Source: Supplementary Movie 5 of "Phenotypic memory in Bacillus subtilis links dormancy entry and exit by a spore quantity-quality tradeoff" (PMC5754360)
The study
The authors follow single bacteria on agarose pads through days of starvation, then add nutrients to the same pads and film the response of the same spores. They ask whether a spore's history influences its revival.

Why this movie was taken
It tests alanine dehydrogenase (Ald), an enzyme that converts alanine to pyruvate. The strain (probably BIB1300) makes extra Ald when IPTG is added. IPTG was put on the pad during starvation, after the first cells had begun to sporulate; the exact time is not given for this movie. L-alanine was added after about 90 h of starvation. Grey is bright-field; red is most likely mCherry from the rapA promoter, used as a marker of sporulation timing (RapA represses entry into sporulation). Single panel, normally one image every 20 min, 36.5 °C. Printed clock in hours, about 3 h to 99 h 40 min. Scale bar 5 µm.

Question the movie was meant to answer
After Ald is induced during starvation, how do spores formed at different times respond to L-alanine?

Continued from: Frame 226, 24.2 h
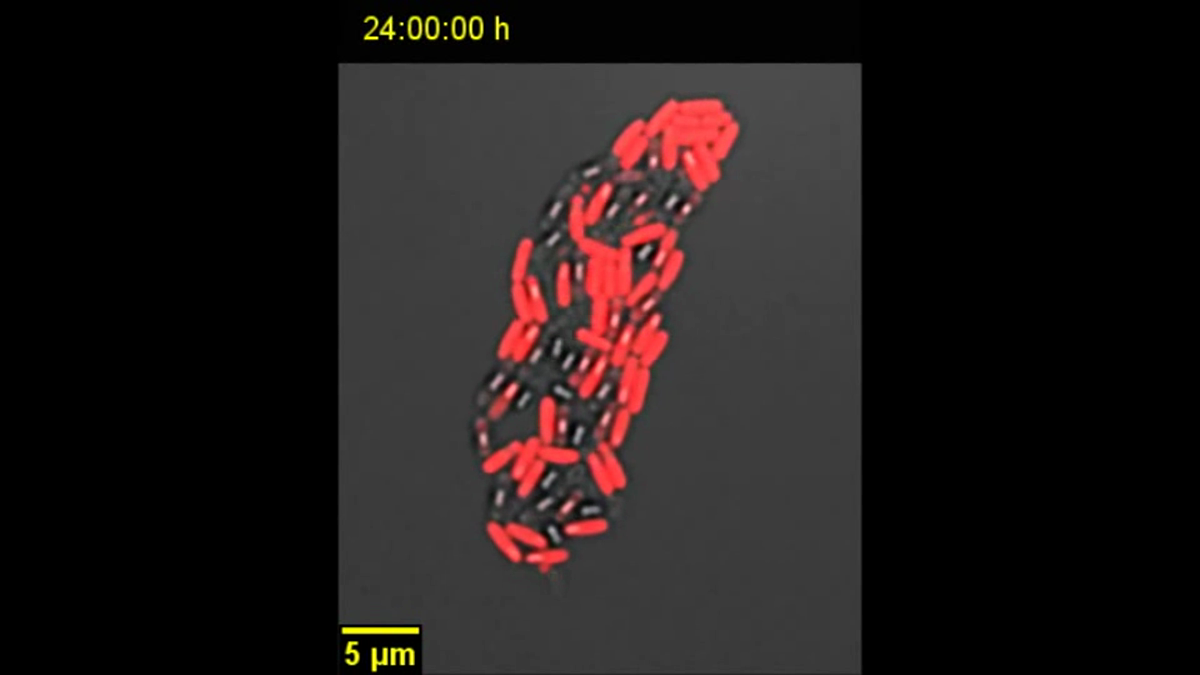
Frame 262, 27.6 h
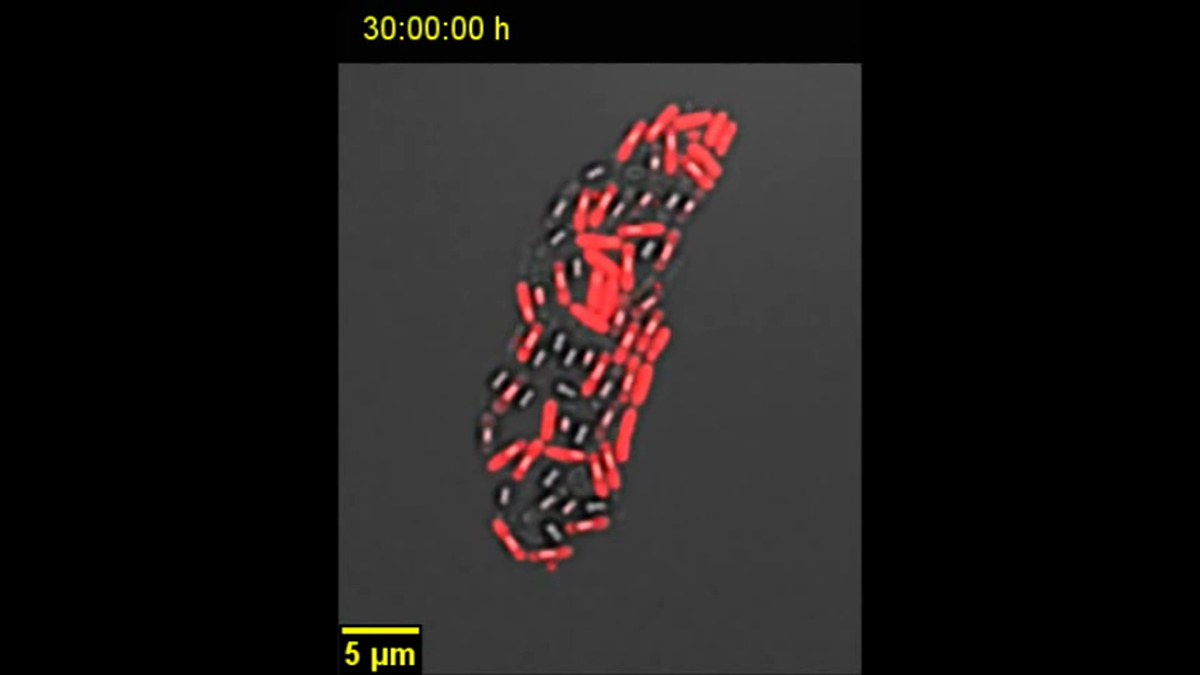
The late rapA-positive group is now sporulating in numbers, and the first of these mother cells are releasing spores. Pale poles seen earlier mature into sharp refractile forespores in rods on both flanks and at the lower tip, most clearly from 26:00 to 30:00. Many appear 6–10 h after IPTG, late enough for some to have septated after induction and probably enclosed fresh Ald.

On the flank, one mother cell fades between 28:00 and 30:00, leaving a compact spore with mCherry signal. This suggests that progenitor protein outlasts mother-cell lysis, as inherited Ald would need to.

Death continues in parallel: rods on both flanks and in the upper cluster vanish without visible spores. The interior bundle tilts and loosens, probably as support is lost. Yet the lower rod of one flank chain lengthens from roughly 2.5 to 3.5 µm, perhaps using nutrients from lysed neighbours, so some late cells have still not committed. The older spores remain refractile and dormant.

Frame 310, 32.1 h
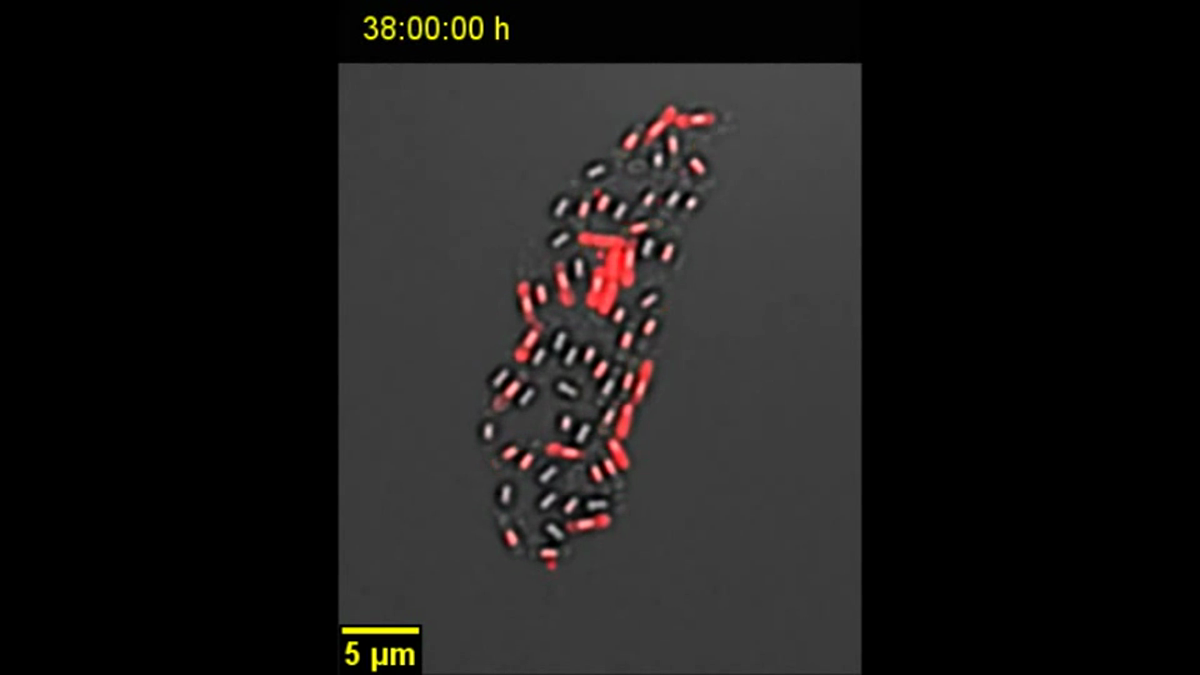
The late group is now finishing sporulation, with mother-cell lysis becoming its main event. From about 35 h, and especially between 36:40 and 38:00, many rods carrying a refractile forespore lose their cytoplasmic mCherry and leave a compact, still-labelled spore, on both flanks, at the lower end and below the upper tip. In *B. subtilis* this is programmed: late mother-cell hydrolases such as CwlC and CwlH open the wall. The cytoplasm leaks out while the core keeps its protein, so Ald made before septation could be retained the same way.

Other rods die earlier without leaving a spore, mainly between 31:20 and 34:00, including several at the upper tip and one in the lower interior.

The flank rod that had lengthened kinks at its middle from 30:20 and has separated into two cells by about 31:00, some 10–11 h after IPTG. By 38:00 each daughter has a pale forespore toward one pole. These two are the strongest candidates for enclosing Ald made after induction, if starved cells could still make much. Some interior-bundle rods also gain pale forespores. The oldest spores remain refractile and dormant.

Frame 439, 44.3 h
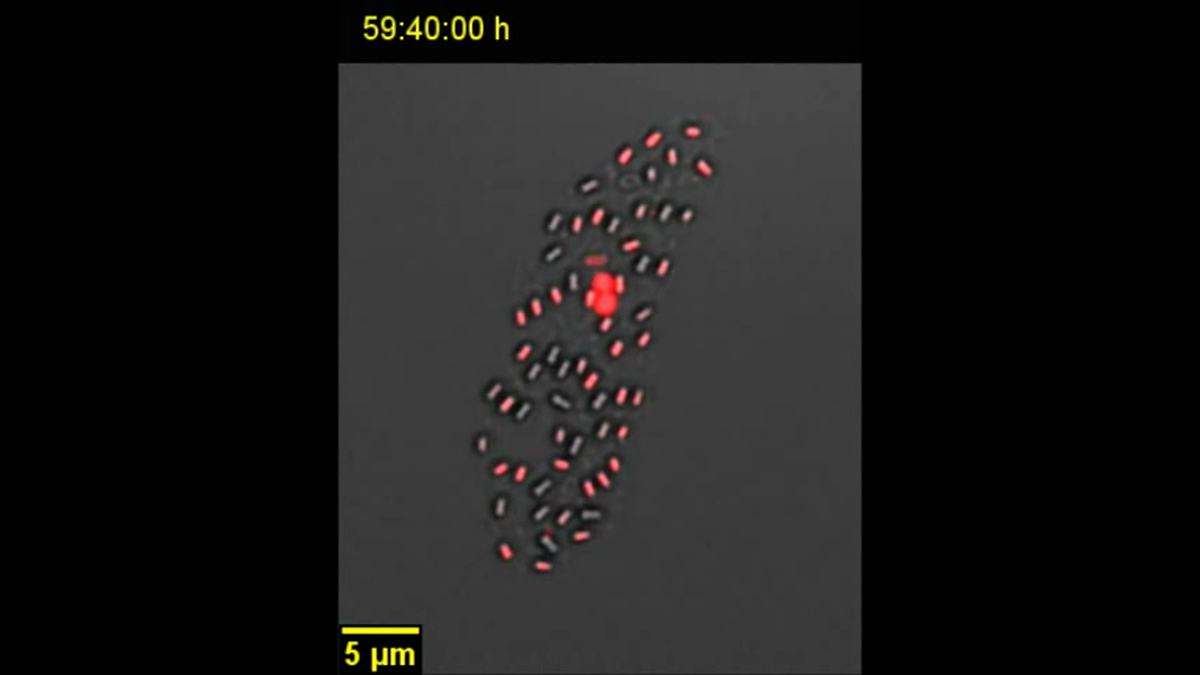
The colony has almost completed its conversion into free spores. The remaining sporangia lyse over about 7 h: those at the upper tip and on one flank by 41:40, and the other flank chain, including both daughters of the rod that divided after IPTG, by 45:20. Each leaves a compact spore that still carries mCherry at 59:40, some 40 h after IPTG. This strengthens the case that core protein, and so inherited Ald, can outlast its mother cell. The simultaneous dimming of all spores at 49:00 and 59:40 is probably focus or illumination, since it reverses in between; nothing indicates germination.

Within the interior bundle, some rods also yield spores, but cells without a visible forespore swell instead. By 43:00 they form two rounded lobes; the upper lobe loses all its signal between 43:20 and 43:40, which fits lysis. The surviving body is egg-shaped, pushes out a second lobe from about 48–49 h and becomes two joined, strongly labelled spheres by 50:40, its outline roughly doubling in area between 44 and 59 h. Loss of rod shape with retained protein suggests a weakened wall around an intact membrane, perhaps after attack by autolysins. The new lobe could be membrane bulging through the wall, a division, or an overlapped second cell. Beside them, one rod at the top of the bundle shortens by half around 41 h and persists as a dim, non-refractile remnant.

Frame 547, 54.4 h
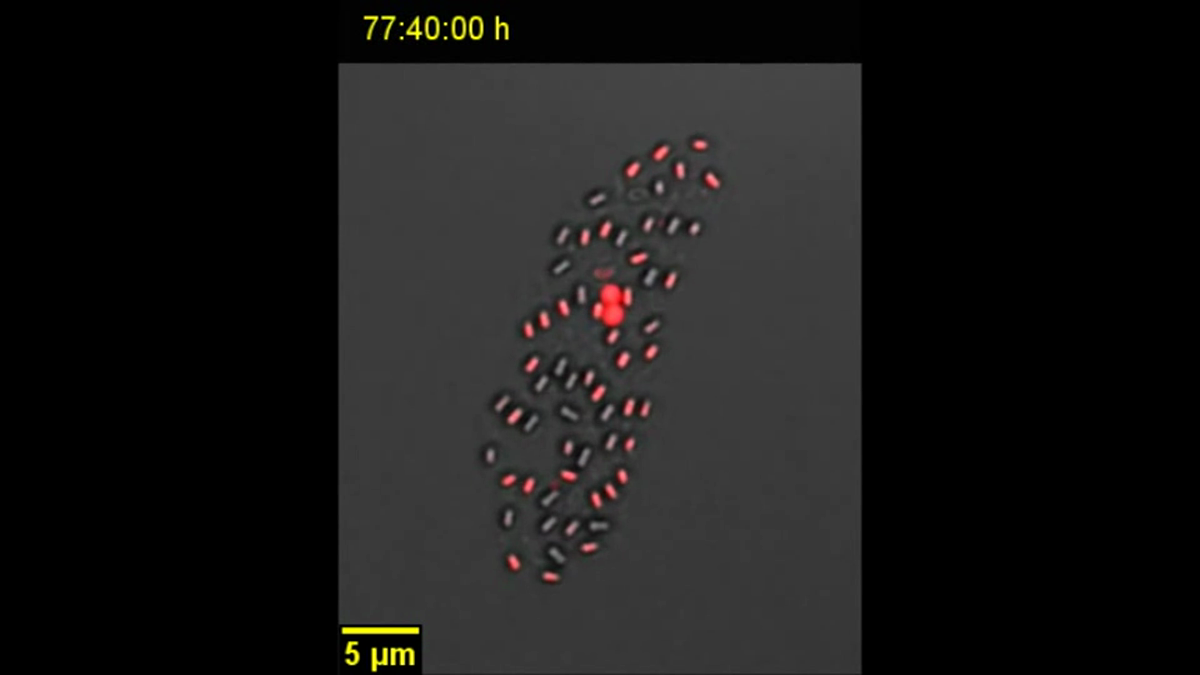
The colony is now essentially a fixed set of dormant spores. From 59:40 to 77:40 every spore I can follow stays refractile and in place relative to its neighbours, with no spontaneous germination. This gives a stable baseline: about 58 h with IPTG has not by itself triggered revival. The late spores still retain clear mCherry while many early ones have little or none, so the reporter still records their different histories. Dehydration of the core probably slows protein turnover, and inherited Ald could persist in the same way, although its abundance and activity are not shown.

The two spherical bodies keep their strong mCherry signal but have stopped enlarging, and perhaps shrink slightly. An intact membrane probably holds their protein in, but retention does not prove they are alive. The non-refractile remnant beside them fades gradually into a faint, curved trace, more consistent with slow leakage, proteolysis or bleaching than with abrupt lysis.

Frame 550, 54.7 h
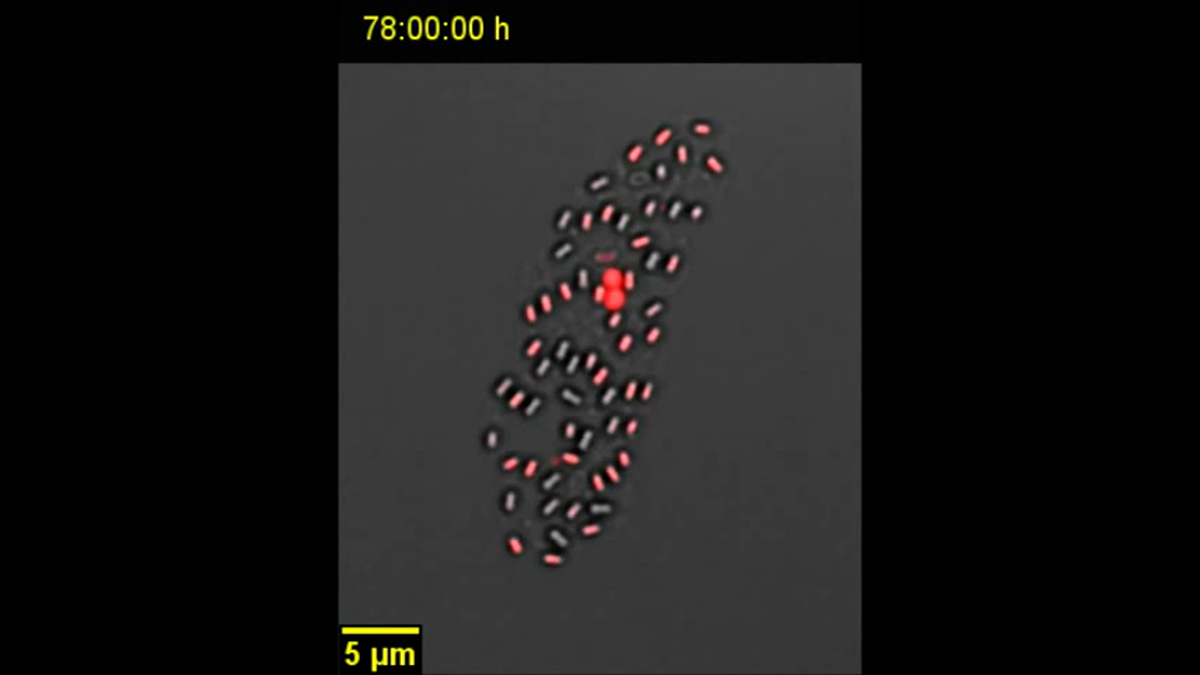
The spores remain dormant, and nothing biological visibly changes in these 20 min. The whole colony moves together by about 1 µm, with spores, spherical bodies and faint remnants keeping their spacing and orientation. This is a shift of the pad or stage, because growth, germination or lysis would alter individual cells or rearrange neighbours.

Every spore I can follow stays refractile, as expected while the core remains dehydrated and rich in calcium-dipicolinate. Early and late spores also keep their contrast in mCherry, so the record of their different histories is intact some 12 h before L-alanine is due. The two spherical bodies hold their label, which fits a membrane that is still a barrier but does not show that they are alive. The curved remnant beside them shows no clear further loss, consistent with the slow fading described before.

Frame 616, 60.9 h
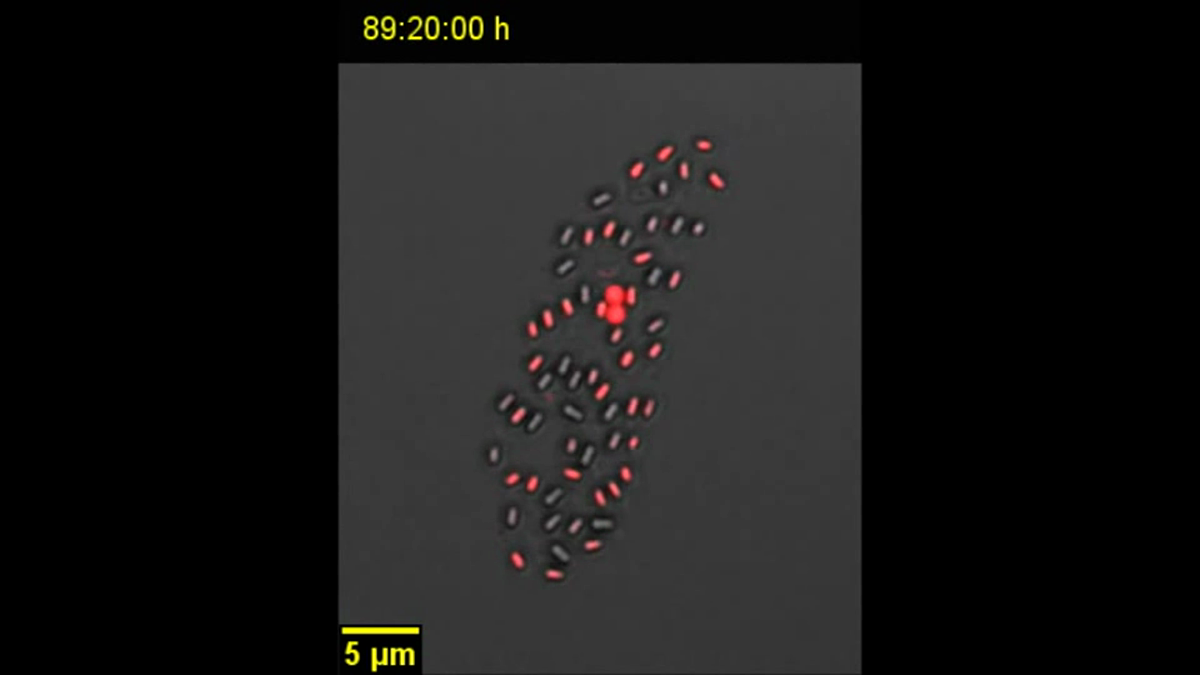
The spores stay dormant right up to the alanine addition, now less than an hour away by the stated schedule. Every spore I can follow persists from 78:00 to 89:20. Their contrast falls and recovers together, which fits focus changes rather than germination, where each spore should darken individually and permanently. The pre-alanine baseline therefore extends to about 70 h with IPTG. It shows that whatever enzyme the late spores carry has not by itself broken dormancy, as expected if the germinant receptors lack their ligand.

Early and late spores still differ in mCherry. One labelled spore on the lower flank looks shorter from about 82:00 but keeps its signal, so it has probably tipped on end.

Only dead material clearly changes: the curved remnant thins to a faint arc and an empty outline near the upper tip becomes harder to see, consistent with slow breakdown. The two spherical bodies keep their label, though their outline may be about a tenth smaller than at 78:00, which focus or bleaching could also produce; alanine may show whether they can still respond.

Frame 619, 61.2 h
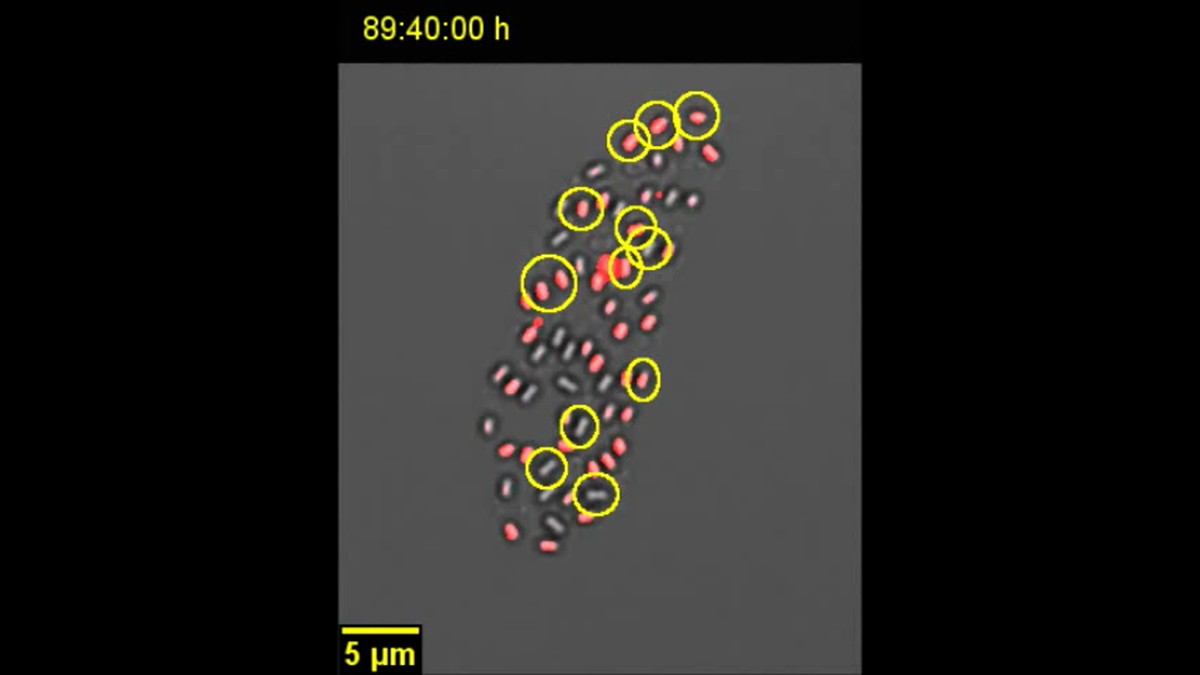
The spores are still dormant at the moment of alanine addition. Early and late spores all remain refractile, as expected while they hold calcium-dipicolinate and a dehydrated core, and although the whole colony has shifted, spores keep their neighbours. They look brighter and plumper together, along with the background, so this is focus or illumination rather than rehydration.

The authors now ring thirteen spores, probably those that will respond. Nine carry clear mCherry, so they formed late, and four have little or none. Since clearly labelled spores make up about 33 of 61 in the colony, late spores are only modestly over-represented. If the rings do mark responders, this leans the way inherited Ald would predict without excluding early spores.

The spherical bodies have changed abruptly after many stable hours. The lower one no longer occupies its place, and the remaining labelled material is smaller and irregular, pressed between the upper body and a neighbouring spore. A fragile, wall-weakened cell probably collapsed or was displaced as the pad was disturbed, which argues against it being a robust survivor.

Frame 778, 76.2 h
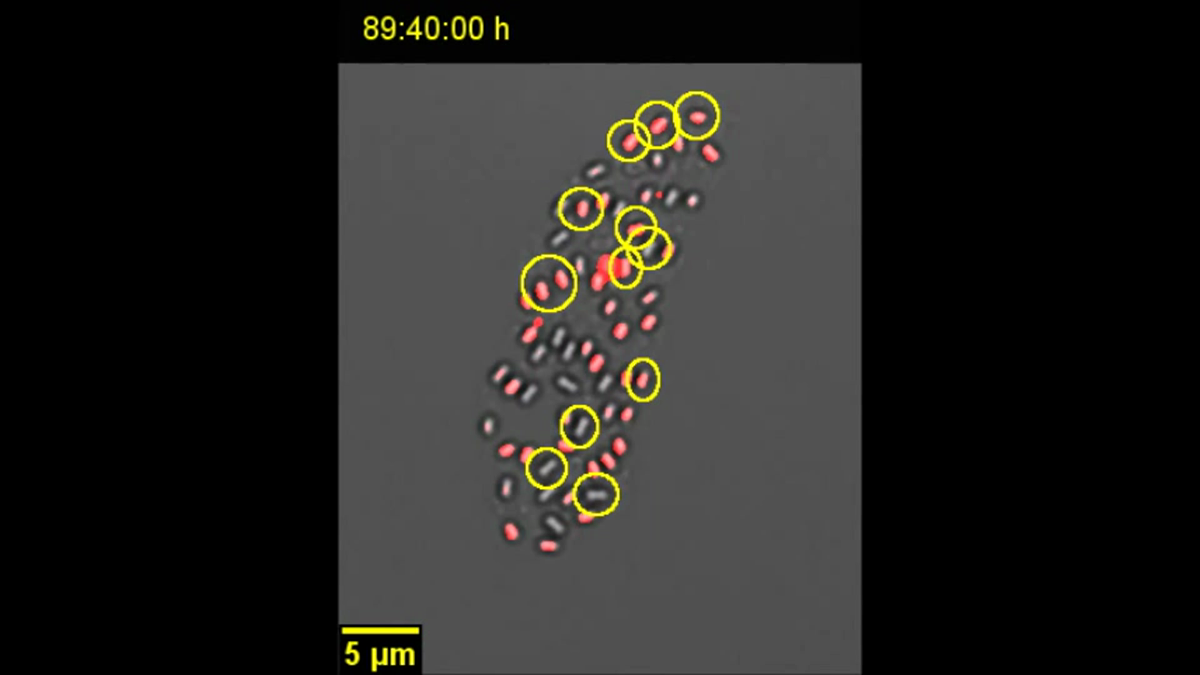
The spores show no new biology here, because the clock stays at 89:40 and every spore, spherical body and faint remnant is unchanged: the authors are holding one image at the moment of alanine addition. This adds no hours to the dormancy baseline and says nothing yet about alanine. Any response, with loss of refractility as the dipicolinate leaves and the core rehydrates, can only be read once the clock moves again.

The still view makes the comparison to come clearer. The ringed spores include both classes, so a response by ringed spores alone would not show that late formation matters. The better test of inherited Ald is probably what fraction of early and of late spores germinates, and what fraction of each goes on to outgrow.

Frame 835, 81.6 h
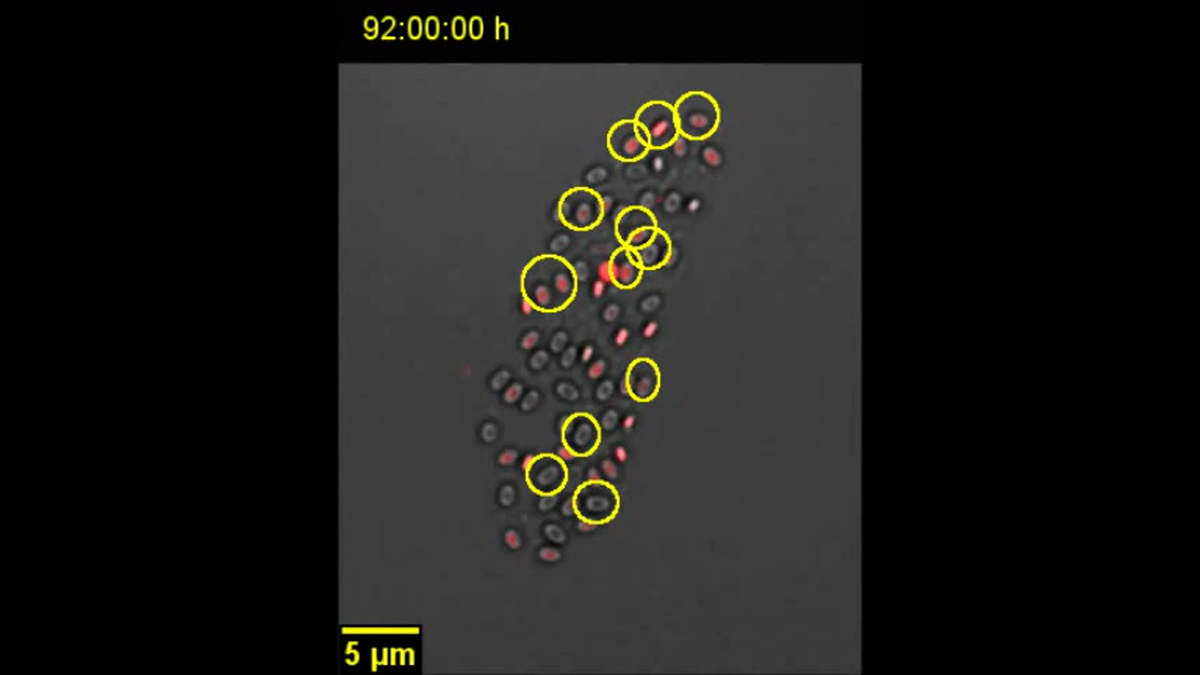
L-alanine has broken dormancy in most of the colony: within 2 h 20 min of 89:40, about fifty of 61 spores change from bright, narrow bodies to plumper, grey ovals. This is germination. GerA activation probably leads to dipicolinate release and cortex hydrolysis, letting water into the core, which swells and loses refractility. The image is darker overall, but neighbouring spores still shine, so the change is individual and real. mCherry falls in many of the germinated spores, probably through dilution as the core swells, although weaker lensing or bleaching could contribute.

About eleven spores remain refractile, and nine of them carry clear mCherry, whereas almost every early spore with little or no label has germinated. Late spores therefore germinate more slowly here. Extra Ald is an unlikely cause: in the authors' companion movie of the rapA reporter strain without induced Ald, labelled spores also stay refractile longer after L-alanine, and the study's supplement reports that Ald does not affect germination. Something else about late formation, perhaps fewer germinant receptors, is more plausible.

No cell has clearly elongated yet. The rings do not mark germination, because many unringed spores germinated and one ringed tip spore did not, so they may mark later outgrowth.

